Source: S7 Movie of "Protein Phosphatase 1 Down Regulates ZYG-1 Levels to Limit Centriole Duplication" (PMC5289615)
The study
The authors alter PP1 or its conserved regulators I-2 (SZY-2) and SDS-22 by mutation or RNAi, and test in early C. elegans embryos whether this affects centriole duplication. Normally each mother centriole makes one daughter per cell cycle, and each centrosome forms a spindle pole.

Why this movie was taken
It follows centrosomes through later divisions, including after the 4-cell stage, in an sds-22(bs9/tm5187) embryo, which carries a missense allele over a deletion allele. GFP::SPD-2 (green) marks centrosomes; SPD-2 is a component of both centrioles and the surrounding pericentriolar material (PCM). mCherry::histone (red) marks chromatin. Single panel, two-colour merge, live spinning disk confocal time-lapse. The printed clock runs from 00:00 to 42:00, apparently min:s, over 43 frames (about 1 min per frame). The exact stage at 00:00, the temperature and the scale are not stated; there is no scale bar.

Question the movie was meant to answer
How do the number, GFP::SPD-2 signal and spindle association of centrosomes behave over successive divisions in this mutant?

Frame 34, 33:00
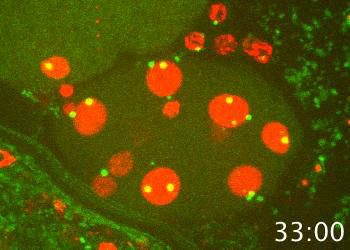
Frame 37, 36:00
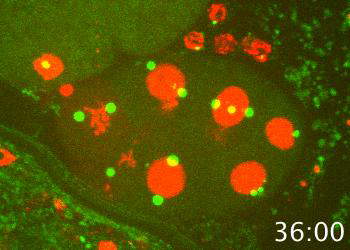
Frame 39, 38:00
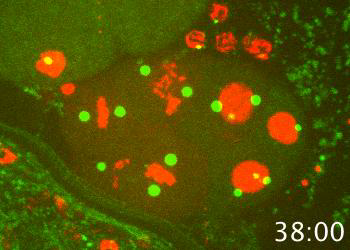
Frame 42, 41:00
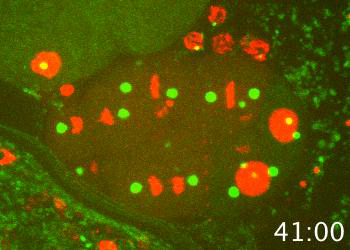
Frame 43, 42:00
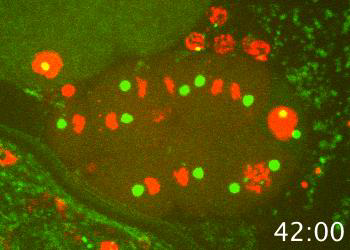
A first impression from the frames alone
E's supposed extra centrosome, and one of C's weak foci, may be the two poles of a deeper AB-lineage spindle. Seen: a dim nucleus lies beside E at 33:00-36:00. Its faint plate appears at 39:00 and parts at 40:00-41:00 along an axis that runs from E toward C. At 40:00 and 41:00 E's small third focus lies just beyond one chromatin set. A weak focus at C's nuclear margin lies just beyond the other set, roughly in line and at a similar distance. The two foci move apart as the chromatids do, and by eye their spacing is close to the pole spacing of the in-focus AB spindles at the same minutes. Established: an anaphase spindle lying in the plane should have a pole at each end at about the depth of its chromatin, and no other poles are visible for this one. Inference: the small size, off-axis position and failure to build a third pole that the notes gave to a weak extra centrosome fit a defocused neighbour's pole. The chromatin bulge toward it at 39:00 could be overlap. This would remove the main example behind the idea that extra centrioles compete poorly for PCM.

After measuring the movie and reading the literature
E's third centrosome probably belongs to a neighbour
In one worm embryo, a small third centrosome-like spot lying over a dividing cell (E) is more likely one end of a neighbouring, out-of-focus cell's spindle than an extra centrosome of E, although no depth data exist to prove it.

The decisive test, the depth and enclosing membrane of each spot, cannot be run from this flat movie. What follows is one spindle in one embryo.

Extra centrosomes are genuine and common in this sds-22 mutant, so a small third SPD-2 spot over E invites the reading that a weak extra centriole failed to gather PCM. A dim nucleus, however, lies partly beneath E from 27:00. It forms a plate at 39:00 and parts at 40:00 and 41:00, in time with the AB cells. Its spindle needs two poles. E's spot lies just beyond the upper chromatid set, and a spot on C's margin lies just beyond the lower one. They are 53 then 61 px apart; in-focus AB anaphase spindles measure 53-64 px. An alignment test that finds 7 of 7 in-focus anaphases finds the deep spindle in 2 of 2 frames, against about 1% for random plates; at the strictest tolerance it finds 5 of 7 and 1 of 2. The brightness of foci and chromatin shifts the same way, in those two frames only.

The spot's history partly agrees. E carries two clear foci at 28:00-32:00 and the third appears at 33:00 beside the dim nucleus. It stays well below E's own poles, and E's plate is bipolar. One other dim spindle also has a reduced pole, so a small spot need not mean little PCM.

Several measurements go the other way. At 34:00-36:00 the spot lies within 3 px of the centre of E's nucleus, and 26-27 px from the visible part of the deep one; an AB-sized nucleus hidden partly under E would resolve this, but that is assumed. E's chromatin lobes around the spot at 39:00. The lower partner is not detectable before 40:00, and it then moves much like C's other weak spot. C has weak foci of its own, arrowed in S9 Fig.

I therefore put the upper spot as a neighbour's pole at about 75%, the full pair at about 55%, and a genuine third E centrosome at about 20%.

The paper does not mention E's spot. It reports that all 79 followed centrosomes eventually gained PCM, and S9 Fig stops at 34:00. No published claim changes; an apparent exception probably goes. In a related mutant, a true third focus joins a tripolar spindle. Four other movies could not test this. The likely result is an overlap artefact, a caution for scoring this recording after the four-cell stage.

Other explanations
1. A genuine, PCM-poor third centrosome of E (about 20%). For: over E's nucleus at 33:00-38:00, centred on it at 34:00-36:00; chromatin lobe at 39:00; a brief third spot at E at 27:00; extras are common in this genotype. Against: only two clear foci at 28:00-32:00; ends off E's plate; fits the deep spindle's geometry.
2. Upper focus is the deep pole but the lower one is C's own extra centrosome (about 20% overall, included in the 75%). For: C has other weak foci (S9 Fig arrows; two adjacent spots at 39:00); the lower focus's shift at 40:00-41:00 (6.7,-0.9) matches C's other weak focus (6.4,-2.2) better than the lower chromatid (5.5,5.2); no partner before 40:00. Against: position, spacing and brightness change fit the spindle.
3. Both foci are unrelated and aligned by chance, or belong to other unseen cells (about 5%). Against: about 1% null.
4. Noise, compression or repeated frames: rejected for the two foci at 41:00 (contrast about 105 each against background 5-8; consecutive frames all differ). Saturation and colour rings limit size and red-overlap readings.

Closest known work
Nearest: PMC5289615 (opened), the same recording; it reports real extra centrosomes that gain PCM and build poles. What is left: this one focus is probably not one of them; no new biology.
PMC9009770 (opened, passages): in chd-1; dpl-1 embryos, a real third SPD-2::mCherry focus (6-plane projection) arises near other centrioles, joins a tripolar spindle and duplicates. E's focus was not seen to do so.
PMC7394549 (opened, passages): ABal/ABar/ABpl/ABpr spindles skew 10-18 deg during division, which makes a tilting deep AB spindle plausible; not about centrosome counts.
Seen in search only: PMC7255964, PMC5714490, PMC5278433.

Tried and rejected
Spot width as a defocus measure: unusable, as bright poles saturate.
First alignment test missed the 40:00 frame, and its first positive-control run found only 2 of 7 in-focus anaphases at 5 px, mainly because a mask cut off the left AB pole. Mask widened and tolerance reported at four values; the null rose from 0.3-0.4% to about 1% at 7 px.
Co-motion, 40:00-41:00: foci midpoint (3.8,-4.8), deep chromatin (7.2,-4.0), E plate (-7.7,-4.2), C nucleus (4.2,0.6). This separates the pair from E's plate but not the lower focus from C. The upper focus alone moved (1.0,-8.8), its chromatid (8.8,-13.2), E's right pole (-2.1,-3.5): not decisive. At 39:00-40:00 E and deep plate move alike, no information.
Following the upper focus against both nuclei at 33:00-38:00: came out nearer E's centre than the visible deep patch, against the reading.
Lower pole search at 35:00-39:00: nothing convincing.

